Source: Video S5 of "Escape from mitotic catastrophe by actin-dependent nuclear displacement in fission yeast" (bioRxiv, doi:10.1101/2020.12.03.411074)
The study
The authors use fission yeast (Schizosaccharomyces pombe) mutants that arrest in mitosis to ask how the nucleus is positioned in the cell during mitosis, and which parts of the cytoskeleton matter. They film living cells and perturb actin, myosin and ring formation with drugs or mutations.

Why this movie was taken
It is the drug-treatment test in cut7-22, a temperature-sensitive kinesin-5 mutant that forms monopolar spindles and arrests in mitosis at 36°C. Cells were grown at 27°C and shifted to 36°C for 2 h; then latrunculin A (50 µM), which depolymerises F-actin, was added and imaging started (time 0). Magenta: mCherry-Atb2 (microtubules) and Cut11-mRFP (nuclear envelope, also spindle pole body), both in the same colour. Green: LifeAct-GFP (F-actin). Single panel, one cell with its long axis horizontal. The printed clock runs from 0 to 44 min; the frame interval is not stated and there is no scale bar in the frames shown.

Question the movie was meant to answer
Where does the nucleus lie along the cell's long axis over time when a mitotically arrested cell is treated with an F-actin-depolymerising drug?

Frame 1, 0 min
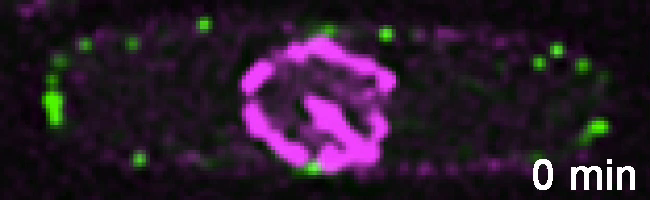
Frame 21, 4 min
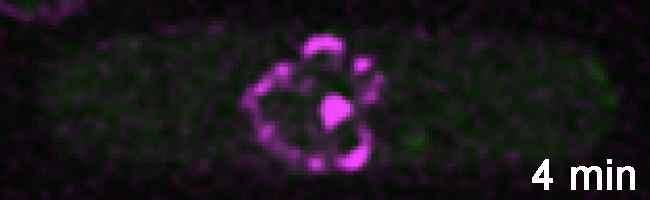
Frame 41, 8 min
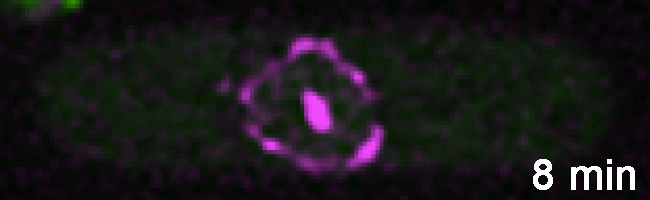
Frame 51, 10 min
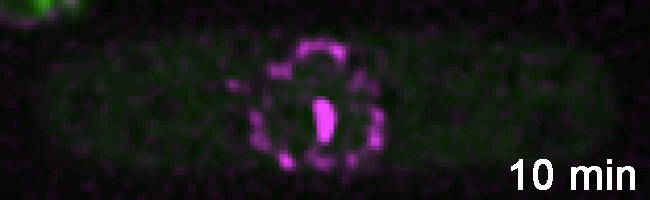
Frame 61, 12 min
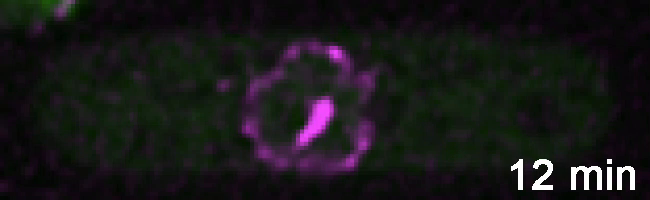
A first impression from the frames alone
Cut11 spots form on both sides of the nucleus near where the medial LifeAct spots were before actin was lost. Frames: LifeAct marks two medial cortical spots at 0 min, and one side is still marked at 2 min. LifeAct is gone by 5 min. From about 28 to 39 min bright Cut11-like spots recur on both sides of the nucleus, close to the cortex and at nearly the same long-axis position, with the spindle body between them and a cleft between two nuclear lobes. Known: cortical division-site proteins such as Mid1 nodes can be present without F-actin. Inference: the envelope may be pinned to an actin-independent cortical site, which could hold the nucleus centrally and shape the cleft. The notes rejected an actin ring as the cause but did not connect the old actin site with the later Cut11 site. The nucleus was central from the start, so chance overlap is possible.

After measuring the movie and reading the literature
Paired envelope spots beside an actin-free mitotic nucleus
In one arrested fission yeast cell without actin, two bright spots on the nuclear rim stayed opposite each other at the cell middle for about 14 minutes, close to where actin spots had been, but whether anything at that old site holds them is untested.

The deciding tests cannot be run here: no movie opened carries a node marker in LatA, S5 shows tubulin and Cut11 in one colour, and there are no z-stacks. The search for a repeat came out against a general claim: 0 of 3 other ring-suppressed cells have a fixed pair of spots. What follows is one cell.

Fission yeast keeps its nuclear envelope in mitosis. In this arrested kinesin-5 mutant with actin removed, the nucleus stays central and becomes two-lobed. The first reader noticed bright envelope spots on both sides of the nucleus near the former actin spots, and proposed that a cortical site surviving actin loss pins the envelope.

The spots are real. With repeated frames collapsed to 45 images, a pair sits opposite each other near the cortex in 13 of 14 images at 28-41 min, against 2 of 23 at 5-27 min. If the whole rim may compete, the count falls to 9 of 14 against 1 of 23. The pairing score, 0.64, exceeds all 300 time shuffles (maximum 0.50), although shuffling ignores ordinary persistence. The spots lie 6 and 13-15 px, a few tenths of a micrometre, from the old LifeAct spots.

The link to old actin is weak. Cell centre, spindle pole body and old actin all agree within about 20 px, so anything medial would match. Timing does not settle it: both sites carry rim signal at 4-14 min, go dim, then refill at 28 min. For pinning, an envelope spot in the Rlc1 movie lies within 4-18 px of the ring in 4 of 8 images, though 34-38 px away earlier, and that cell has a ring.

I prefer a waist between two lobes in the plane of the spindle pole body. Spots, cleft and pole body are in line, sometimes joined by rods. Where colours are separate, microtubules reach Cut11-bright corners and the pole body lies in a notch. Against this, the spots hardly track the pole body, notched S6 and S7 nuclei lack a fixed pair, and a LatA-treated tubulin mutant is also waisted, so microtubule pushing alone is not enough. Cause remains inference.

The authors display this cell in Fig. 2A and waisted LatA nuclei in Fig. S1C (4 of 4 mutants, one cell each), but the passages read measure only position. The nearest paper opened reports nuclear fission that latrunculin blocks; lobing without actin differs. I found no report of the paired spots.

Test: node protein, Cut11 and separately coloured tubulin, in z-stacks of many LatA cells, with and without Mid1.

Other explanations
(1) Envelope pinned to an actin-independent cortical division site (about 15%). FOR: stable x, both spots near the cortex, 0.15-0.4 um from old actin; a rim signal at both sites at 4-14 min; an S4 envelope spot beside the Rlc1 ring in 4 of 8 frames; midline waists in LatA mutants, including the tubulin mutant. AGAINST: 0 of 3 ring-suppressed cells; sites dim at about 17-27 min; rim brighter elsewhere in 5 of 14 frames; S4 has a ring; no node marker exists in any movie opened.

(2) Shared position only (about 20%): cell centre 323.5, SPB 331 and old actin 311-328 agree within about 20 px, so position cannot separate causes.

(3) Tubulin, not Cut11, in the spots (about 5%): same colour, cannot be excluded.

(4) Artefact: repeats removed; green bleed into red is only important while LifeAct is bright, 0-3 min. Focus change or nuclear rotation was not testable in one projected or single-plane view.

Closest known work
Nearest opened: PMC2953530 (keyword passages). Castagnetti et al. 2010 saw ruffled, then pinched Cut11-marked nuclei in arrest without spindle microtubules. Same: a nucleus becoming two masses in mitotic arrest. Differs: theirs needed F-actin and LatA blocked both ruffling and fission; here lobing goes on in LatA with a monopolar spindle. What is left as new is the fixed opposed pair of spots, in one cell. 
PMC7814194 (opened in part): published version of the source; same cell, reports only loss of displacement. 
Not opened, abstracts seen only: PMC1993828 (nuclear shape as vesicle mechanics); PMC4425460 (Mid1 as a nucleus-to-cortex cue); PMC8015250 (actin-cable nuclear movement).

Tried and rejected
Fixed pairs sought in S6, S7 and S11: none. Residual LifeAct at the late spots: green minus bleed is low there at 28-41 min, not raised. Spot-SPB co-movement: too little SPB motion to decide. My earlier timing argument, that the sites were empty until 28 min, was dropped: both had rim signal at 4-14 min. S4: automated SPB tracking failed late (about 29 min on) and dim bottom peaks are green bleed, so only bright spots were counted. Could not be run: node marker, separate tubulin colour in S5, z-stacks, more LatA cells.

